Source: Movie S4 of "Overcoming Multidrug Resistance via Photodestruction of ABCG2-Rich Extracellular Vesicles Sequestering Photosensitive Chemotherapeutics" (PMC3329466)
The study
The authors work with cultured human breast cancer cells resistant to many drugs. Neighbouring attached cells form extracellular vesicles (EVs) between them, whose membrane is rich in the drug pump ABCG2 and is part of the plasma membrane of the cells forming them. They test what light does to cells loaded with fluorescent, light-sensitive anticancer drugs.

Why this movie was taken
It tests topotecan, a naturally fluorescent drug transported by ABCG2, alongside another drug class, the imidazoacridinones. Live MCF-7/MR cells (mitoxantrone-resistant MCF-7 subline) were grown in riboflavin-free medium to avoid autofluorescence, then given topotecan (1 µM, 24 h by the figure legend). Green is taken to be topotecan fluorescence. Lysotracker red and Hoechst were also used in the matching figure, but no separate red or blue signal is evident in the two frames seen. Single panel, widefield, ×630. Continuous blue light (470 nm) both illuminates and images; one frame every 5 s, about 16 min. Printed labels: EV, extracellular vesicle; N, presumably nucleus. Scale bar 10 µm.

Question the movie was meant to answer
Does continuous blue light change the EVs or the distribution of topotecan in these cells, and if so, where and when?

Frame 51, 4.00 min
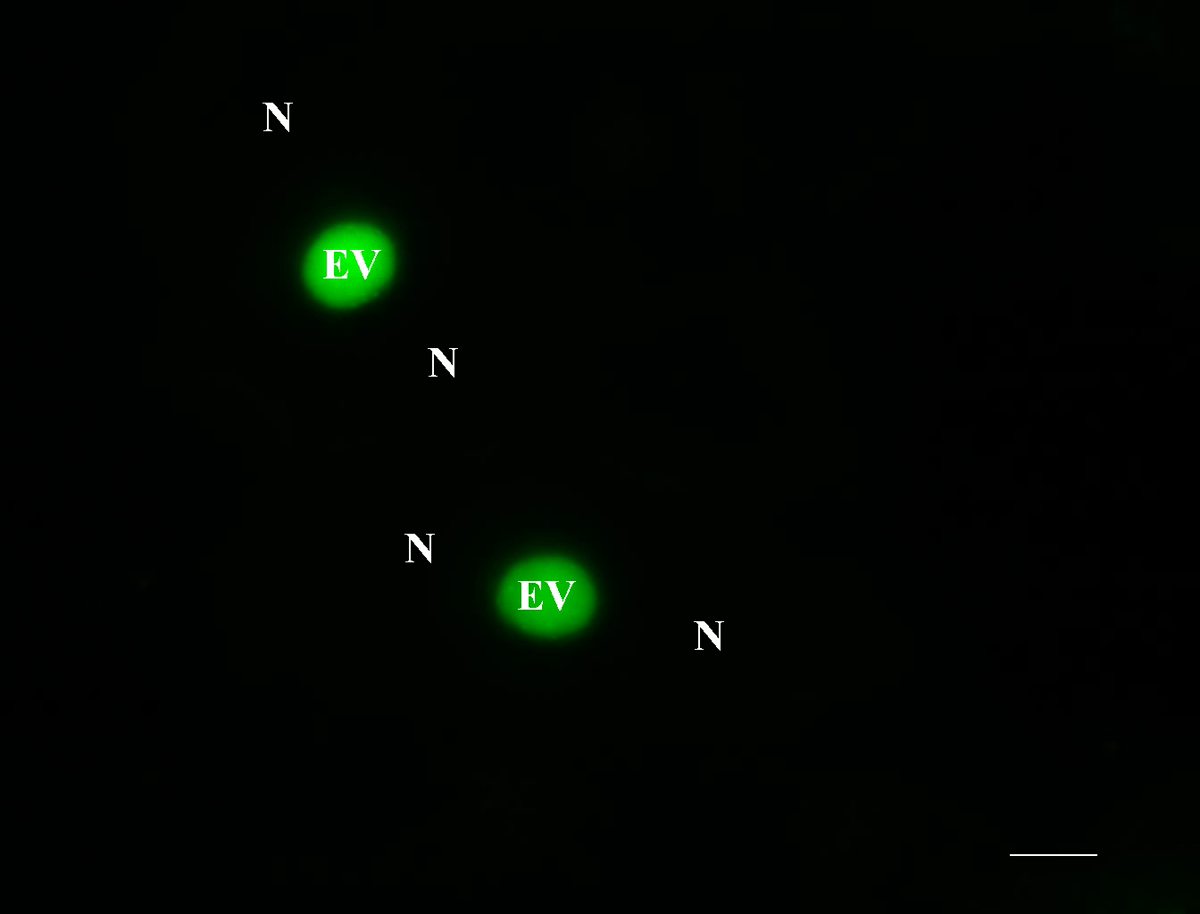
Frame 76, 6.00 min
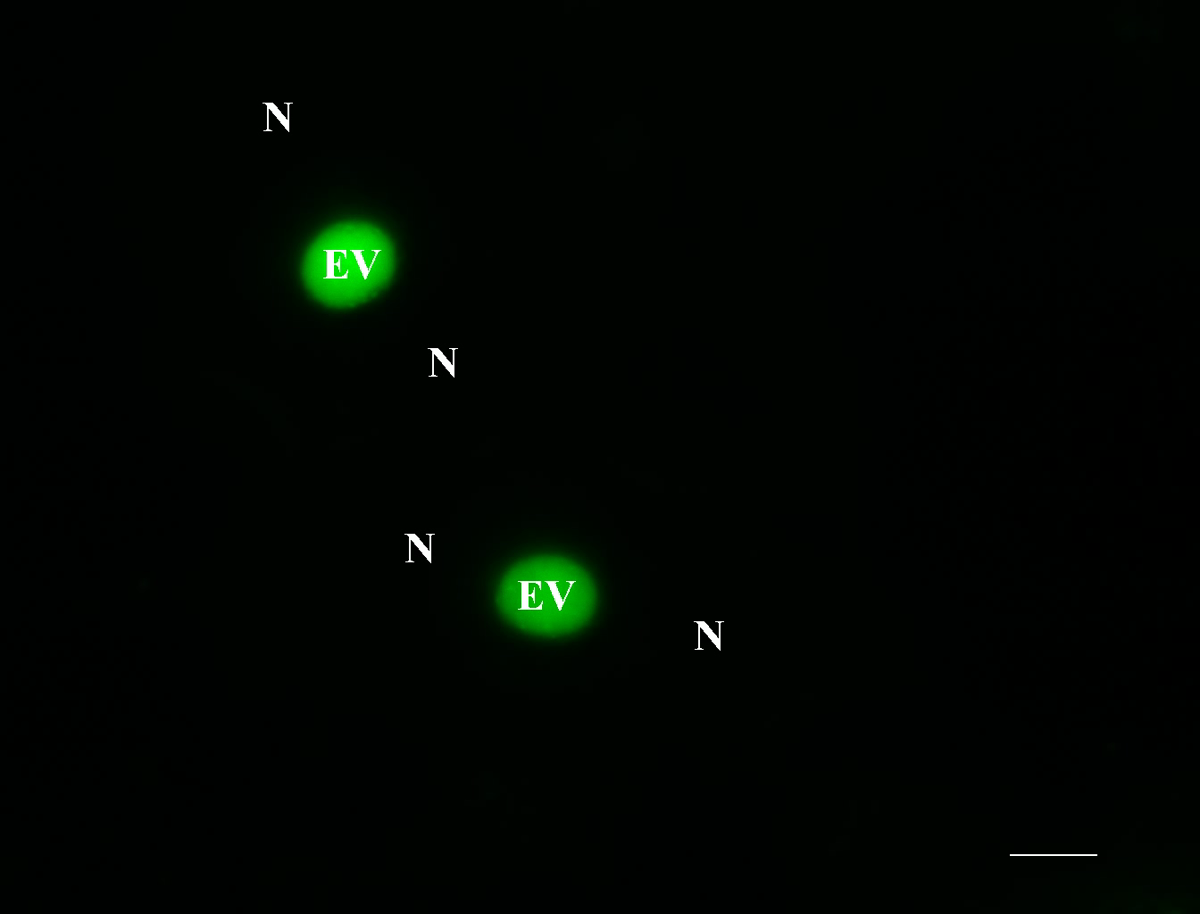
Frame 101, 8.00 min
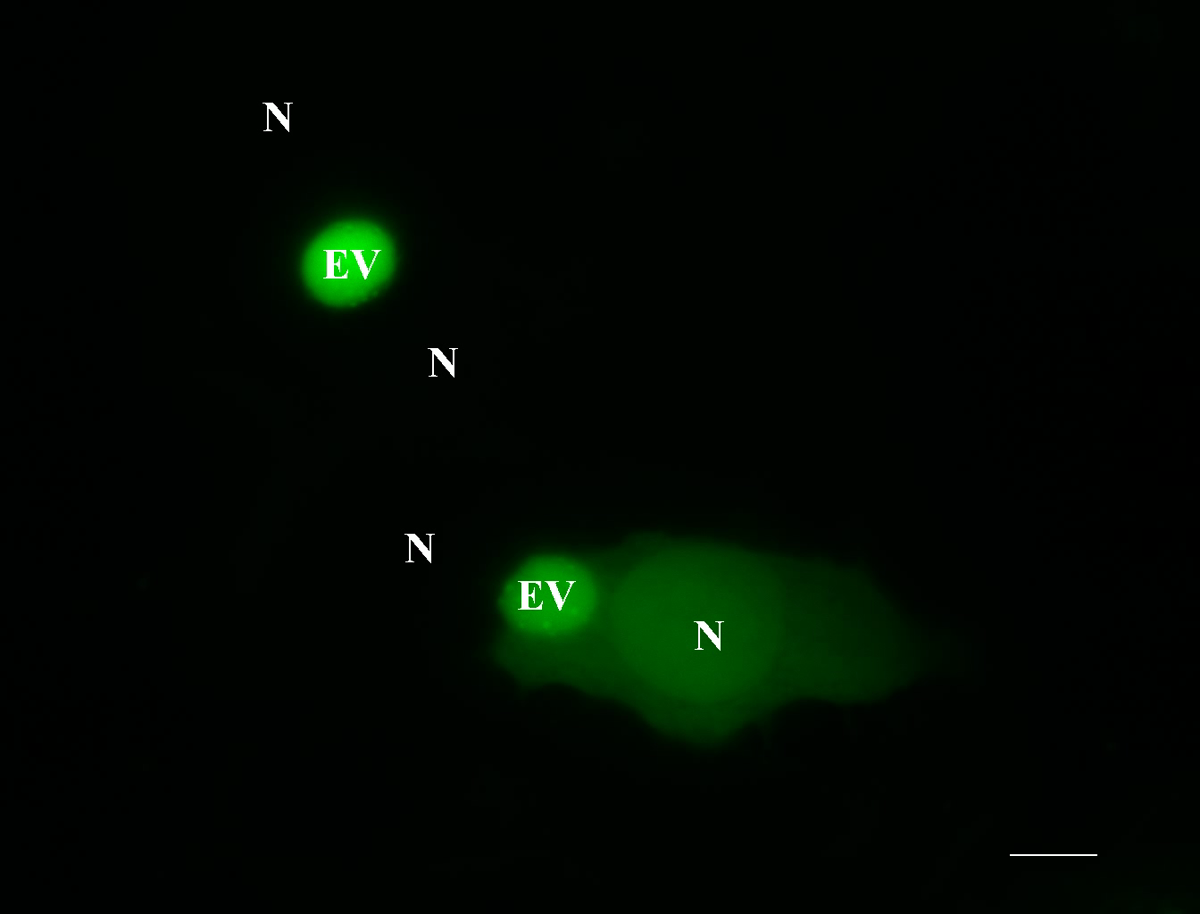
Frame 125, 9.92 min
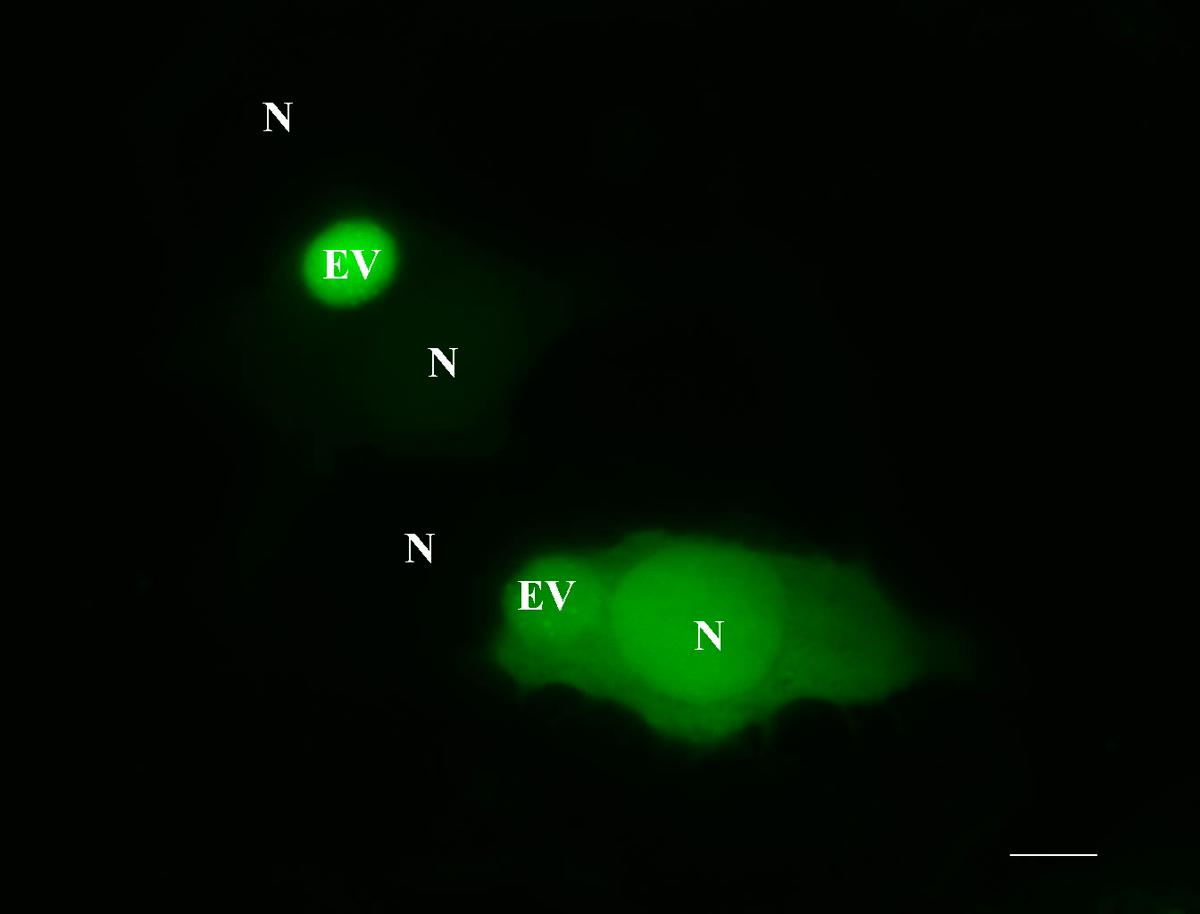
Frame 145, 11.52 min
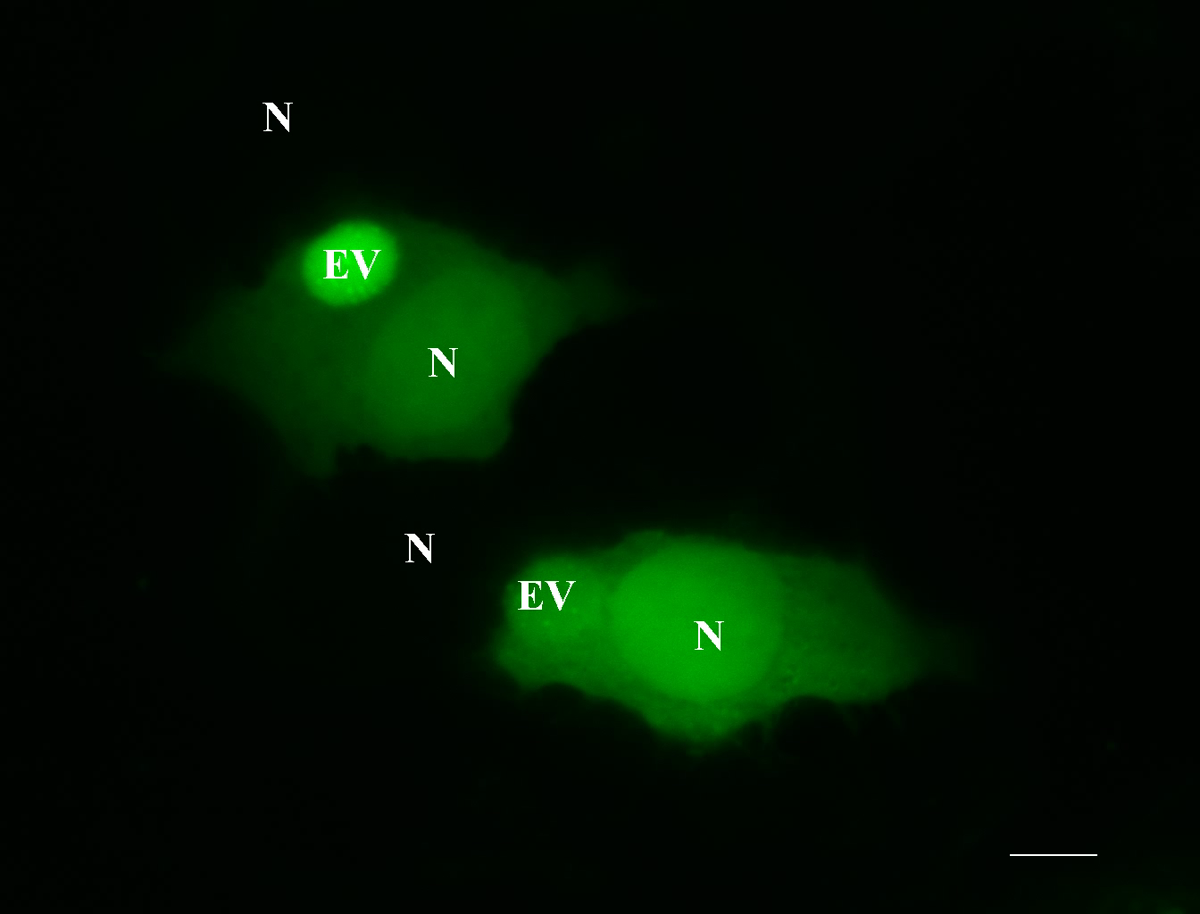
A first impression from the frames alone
The filled cell seems to emit several times more total light than its EV held before the leak. Frames: before the leak, signal is confined to a lumen about 10 µm across. By about 9-9.6 min the nucleus alone, about 20 µm across, is nearly as bright as the dimmed EV, and a large cytoplasm is also lit, yet the EV has not gone dark. By eye, the summed light of cell plus EV is several times the EV's original sum (rough estimate, not measured). Thickness cannot explain it, because widefield roughly sums light through depth. Inference: topotecan in the EV may be strongly self-quenched or absorbing its own excitation, so the EV holds much more drug than its brightness suggests. Alternatives are brighter fluorescence after binding DNA or protein or after a pH change, a rise in display gain as the upper EV bleaches, a nonlinear display, or another drug source. If quenching is real, EV brightness greatly underestimates stored dose, and early loss from the EV can be nearly invisible.

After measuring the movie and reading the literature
Leaking drug glows more than its vesicle did
In the one well-controlled leak, a drug-filled compartment between cancer cells plus the cell it leaked into gave about six times more green light than the compartment had alone, so its brightness may understate how much drug it held.

Drug-resistant breast cancer cells pump topotecan into sealed spaces between neighbours (EVs). Blue light bursts two of them in Movie S4. The lower one leaks from frame 92 while the upper stays intact until about frame 121, giving a brightness standard for 2.4 minutes. So one leak of one can be tested well.

The cause was not tested: there is no brightness curve, lifetime, EV pH, drug-free rupture control or raw data. What is seen is the light balance.

Against the intact EV, the lower EV plus its filled cell emits 6.2-6.5 times more light at frames 114-121 than the EV did before. A dim corner patch used instead gives 6.4-fold, and different cell outlines give 5.1-7.05. Light gained outside the EV is 6.4 times everything the EV emitted. The EV has lost about 7% of its apparent brightness when the total has more than doubled, though overlying cytoplasm flatters that number.

Display artefacts do not explain this window. The corner patch changes 1.01-fold, three other dim patches do not rise, nothing is clipped, and power-law displays from 0.45 to 15 leave at least 4.6-fold.

Other measurements narrow the claim. After frame 121 the movie appears to be rescaled. Corrected by the corner patch, the upper leak gives only 2.0-3.2-fold, and the lower cell falls to 1.85-fold. In Movie S1, with another drug, total light over a doubtful reference stays flat; S2 and S3 cannot be scored.

The likeliest reading is that topotecan in this EV was dimmer per molecule than in the cell. Cells were washed, this cell was dark before, and lit neighbours stay dark. The first reader's self-quenching is plausible, since other compounds reach 560-1000-fold in such EVs, but dark dimers alone would allow only about 2-3-fold by my estimate, and the EV dims rather than brightens. A mildly acidic lumen would do equally well, because topotecan's hydroxyl has pKa 6.5 and the deprotonated form absorbs furthest toward blue; absent Lysotracker staining argues weakly against it. A fluorescent product in the damaged cell is not excluded. Self-absorption is improbable.

The paper reports leakage and nuclear accumulation but no light balance; Figure 8a,d shows it without comment. The nearest opened paper, PMC3025911, describes drug concentration in these EVs. Dequenching on release is known for liposomes (abstracts). This is a new case of a known kind: EV brightness should not be read as dose without calibration.

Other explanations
1. Display gain rise over frames 76-121 (under 2%). Per-frame rescaling is likely, but the upper EV and corner patch (1.01-fold) hold steady.
2. Nonlinear display or clipping (under 5%). Exponents 0.45-15 leave at least 4.6-fold; lower EV is dimmer than upper EV and unclipped.
3. Self-absorption in the EV (about 2%). At about 1 mM over 10 um, 470 nm absorbance should be about 0.01 or less (inference).
4. Light-made fluorescent product, or autofluorescence of the damaged cell (about 10%). For: blue light and ROS; no drug-free or dark-rupture control. Against: onset within frames of the leak; undamaged lit cells stay dark, which does not exclude it for a damaged cell.
5. Another drug source (about 3%). Washed in PBS; cell dark before; no lysosomal topotecan reported in MCF-7 or MCF-10A.
6. EV light lost by focus (about 4%). Sharp EV edges, nearly converged growth curve.

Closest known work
Nearest opened: PMC3025911 (passages): same EVs concentrate topotecan; cites 560- and 1000-fold for riboflavin and mitoxantrone; no brightness-versus-dose issue in passages read. Left as new: one measured light gain on release.
PMC3329466 (passages): same movie, leak only.
PMC10303446 (in part): topotecan photophysics in water and cyclodextrin, pKa 6.5; no cells or release.
PMC5463073 (keywords): liposomal topotecan; no dequenching passage found.
PMC6260427, PMC7238156, PMC7650594 (abstracts only): quenched dyes in liposomes light up on release; same principle, engineered carriers.
None of 10 searches found light gain when topotecan leaves a cellular compartment.

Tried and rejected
Gain change (rejected by upper EV and four dim patches). Power-law display. Clipping and repeated frames. Lost halo. A frame-maximum autoscale test was contaminated by label pixels; redone without labels it gives 213 +/- 6, compatible with autoscaling but not proof. The upper leak as an independent 8-fold repeat was rejected: corrected by the corner patch it is 2 to 3-fold. Absolute dose cannot be estimated.

